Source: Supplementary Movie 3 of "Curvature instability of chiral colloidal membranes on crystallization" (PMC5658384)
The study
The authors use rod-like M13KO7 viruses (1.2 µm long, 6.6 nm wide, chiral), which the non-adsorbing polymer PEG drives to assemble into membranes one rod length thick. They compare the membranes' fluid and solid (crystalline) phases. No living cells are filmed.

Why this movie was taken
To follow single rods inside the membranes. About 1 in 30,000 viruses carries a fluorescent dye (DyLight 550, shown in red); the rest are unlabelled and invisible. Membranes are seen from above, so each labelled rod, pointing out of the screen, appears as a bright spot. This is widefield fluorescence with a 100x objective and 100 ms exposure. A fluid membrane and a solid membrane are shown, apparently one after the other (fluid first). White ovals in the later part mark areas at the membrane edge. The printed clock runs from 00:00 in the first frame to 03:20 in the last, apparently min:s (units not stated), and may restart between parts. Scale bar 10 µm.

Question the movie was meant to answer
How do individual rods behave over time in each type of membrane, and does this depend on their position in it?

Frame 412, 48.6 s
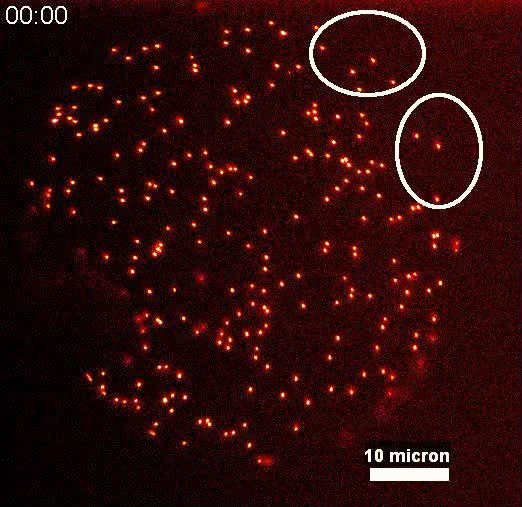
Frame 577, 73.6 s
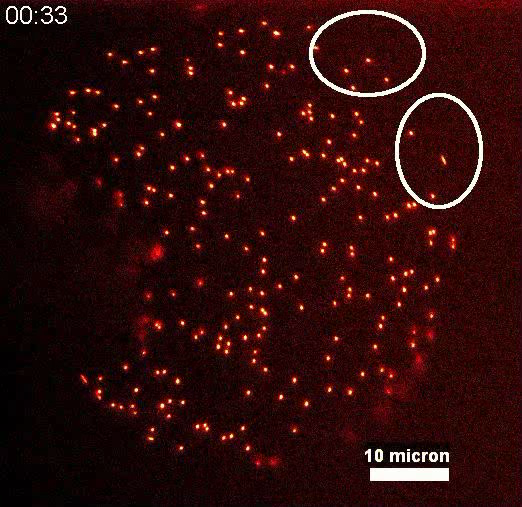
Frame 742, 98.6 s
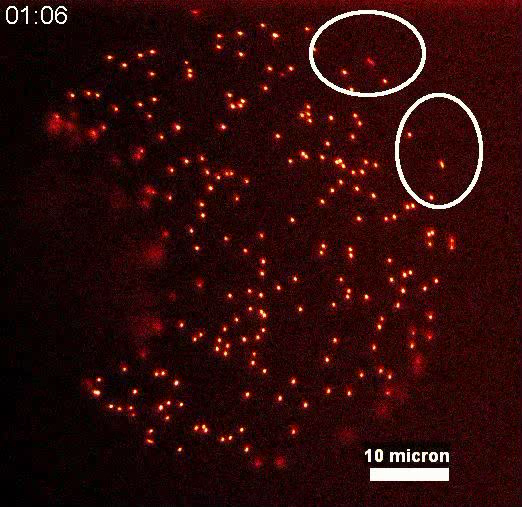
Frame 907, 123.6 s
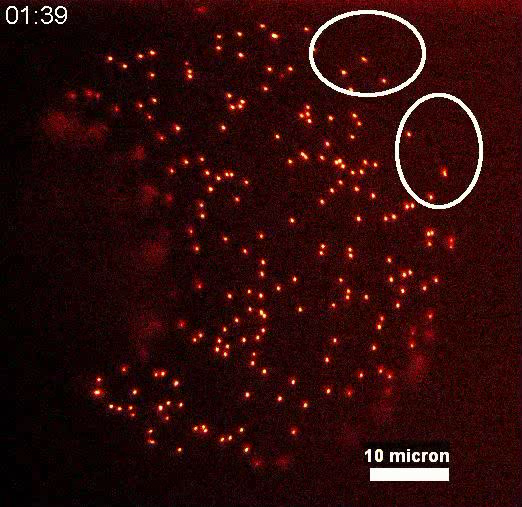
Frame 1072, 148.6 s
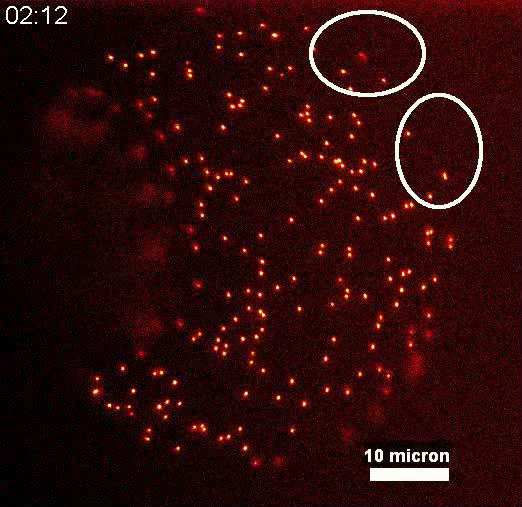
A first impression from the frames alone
In the solid's border, rods slide while leaning and pause while upright, so tilt may gate mobility. Seen and measured in the notes: both rods alternate between near-spot and streak. A streak goes with a position 0.3 to 0.4 µm farther out, and leaning rods move about three to four times farther in 3 s than upright ones. The right-oval rod is a still spot at first, becomes a streak by about 63 s, then slides nearly 3 µm. Established: chiral twist is expelled to the rim of such membranes. Inference: pauses are returns to the upright, caged inner side of a twisted, disordered strip, so intermittency would arise from exchange across a border a few tenths of a micrometre wide and not from fixed traps. It rests on two rods.

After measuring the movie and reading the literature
Edge rods slide when tilted, pause when upright
In one solid virus membrane, all six mobile rods found at its rim slid farther along the edge while they looked tilted than while upright, and the authors' own movie legend already reads the spots and lines as rods attaching to and detaching from the solid.

Two tests went against a wider claim and come first. Rod by rod, the fluid membrane's rim does not show a general tilt-speed link: 12 of 18 rods positive (sign test p=0.24), 7 of 18 individually below 0.05, although pooled bins rise. And one of six mobile solid-rim rods, out of focus, does not sit farther out when its spot is longer (r=-0.23). No test here can establish cause: that needs changed chirality, denser edge labels or twist maps, which this paper's movies do not provide.

The observation itself is real. The membrane's interior is a crystal of upright rods, and its rim leans along the edge. A census of 214 solid tracks found seven mobile in-focus tracks, from six rods. In all six, steps along the rim are larger when the spot is longer: 2 to 28 times in mean square over 1.2 s, p 0.004 to 0.019. In the four sharp rods, including both oval rods, longer streaks also lie farther out (r 0.87-0.90; 0.69 in one later segment). In the oval rods the shift is about 0.25 µm and 3 s steps are 3.2 and 6.0 times larger when leaning. Static elongated pairs barely move and show no radial link, though one has a weak step link.

The interpretation is partly supported. Exchange between a tilted mobile strip and an upright slow inner side fits. "Caged" is too strong: the most upright rim rods still have D of 0.0025 µm2/s, against a published bulk value of 1.3e-6. Mobility rises gradually across pooled streak bins, but a two-state switch smoothed over 1.2 s is not excluded. Whether tilt or depth is in control is not settled; partial correlations lean to tilt in three of four sharp rods, without a significance test.

The main reading is the authors' own. The Movie 3 legend calls spots attachment and lines detachment and says the ovals highlight these events. The text describes an uncrystallised twisted rim and measures edge MSD only while rods move; Fig. 3a plots 50 edge rods and Supplementary Fig. 6 follows them for ten days. Figs 1, 2 and 4 do not plot rod motion. Surface-mobile layers in colloidal glasses are the nearest other work opened. What is left is a small quantification, from six rods in one membrane.

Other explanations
1. Tilt itself sets mobility, independent of depth ("gates"): partial correlations lean that way in 3 of 4 sharp rods, untested for significance; needs rods at equal depth with different tilt. 35%, not exclusive of the main explanation.
2. Strict two-state attachment/detachment (authors' wording): pauses fit; graded D and residual creep sit less well but are not decisive. 45% as sufficient.
3. The tilt-speed link is a property of any twisted rim, crystal or not: AGAINST, by rod: in the fluid membrane only 12 of 18 rim rods have a positive link (sign test p=0.24), 7 of 18 have p<0.05, median rank correlation 0.15, and at least three go clearly the other way. FOR: pooled D rises 0.010, 0.012, 0.018, 0.089, but this mixes rods, and the top bin is 89 intervals from 9 rods. Fluid tracks are short (about 41 s). 25%.
4. Fixed traps: upright slow episodes recur at several places along the path (a check map). 5%.
5. Fit, drift, focus or blur artefact: sharp rods keep a narrow short axis, static pairs barely move. Under 3% for the four sharp rods; possible for the two blurred ones.
6. Buckling that tilts the whole rim: other rods in the ovals stay round while the outer rod flickers (by eye). 3%.

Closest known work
PMC5658384 (source; opened): same rods, same spot = attached, line = detached reading, same liquid rim. Left as new: only the numbers (step against streak length in 6 rods, 0.25 µm outward shift, non-zero upright mobility). PMC10022898 (passages opened): premelted mobile surface layer on colloidal glasses with single-particle kinetics; no rods, tilt or chirality. PMC9633806 (passages opened): surface melting of a 2D colloidal glass; no tilt. Source reference 29, cited for the tilted edge, was not found or opened. Eight searches gave no tilt-mobility measurement in such membranes; the index is limited.

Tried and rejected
Fluid-rim extension: the pooled trend did not hold rod by rod, so it was dropped. First tracking script gave no output and a plotting script failed; both rerun. Linking split the right rod into two segments. Automatic streak lists were mostly static interior pairs, used as controls. Many unaligned fluid 'streaks' gave mixed ratios. The census added two rods missed at first; both are blurred, and one contradicts the outward shift. The lower-left rod was followed only for about its first 64 s. "Upright" quartiles are slightly wider than bulk spots, so fixed bins were added.

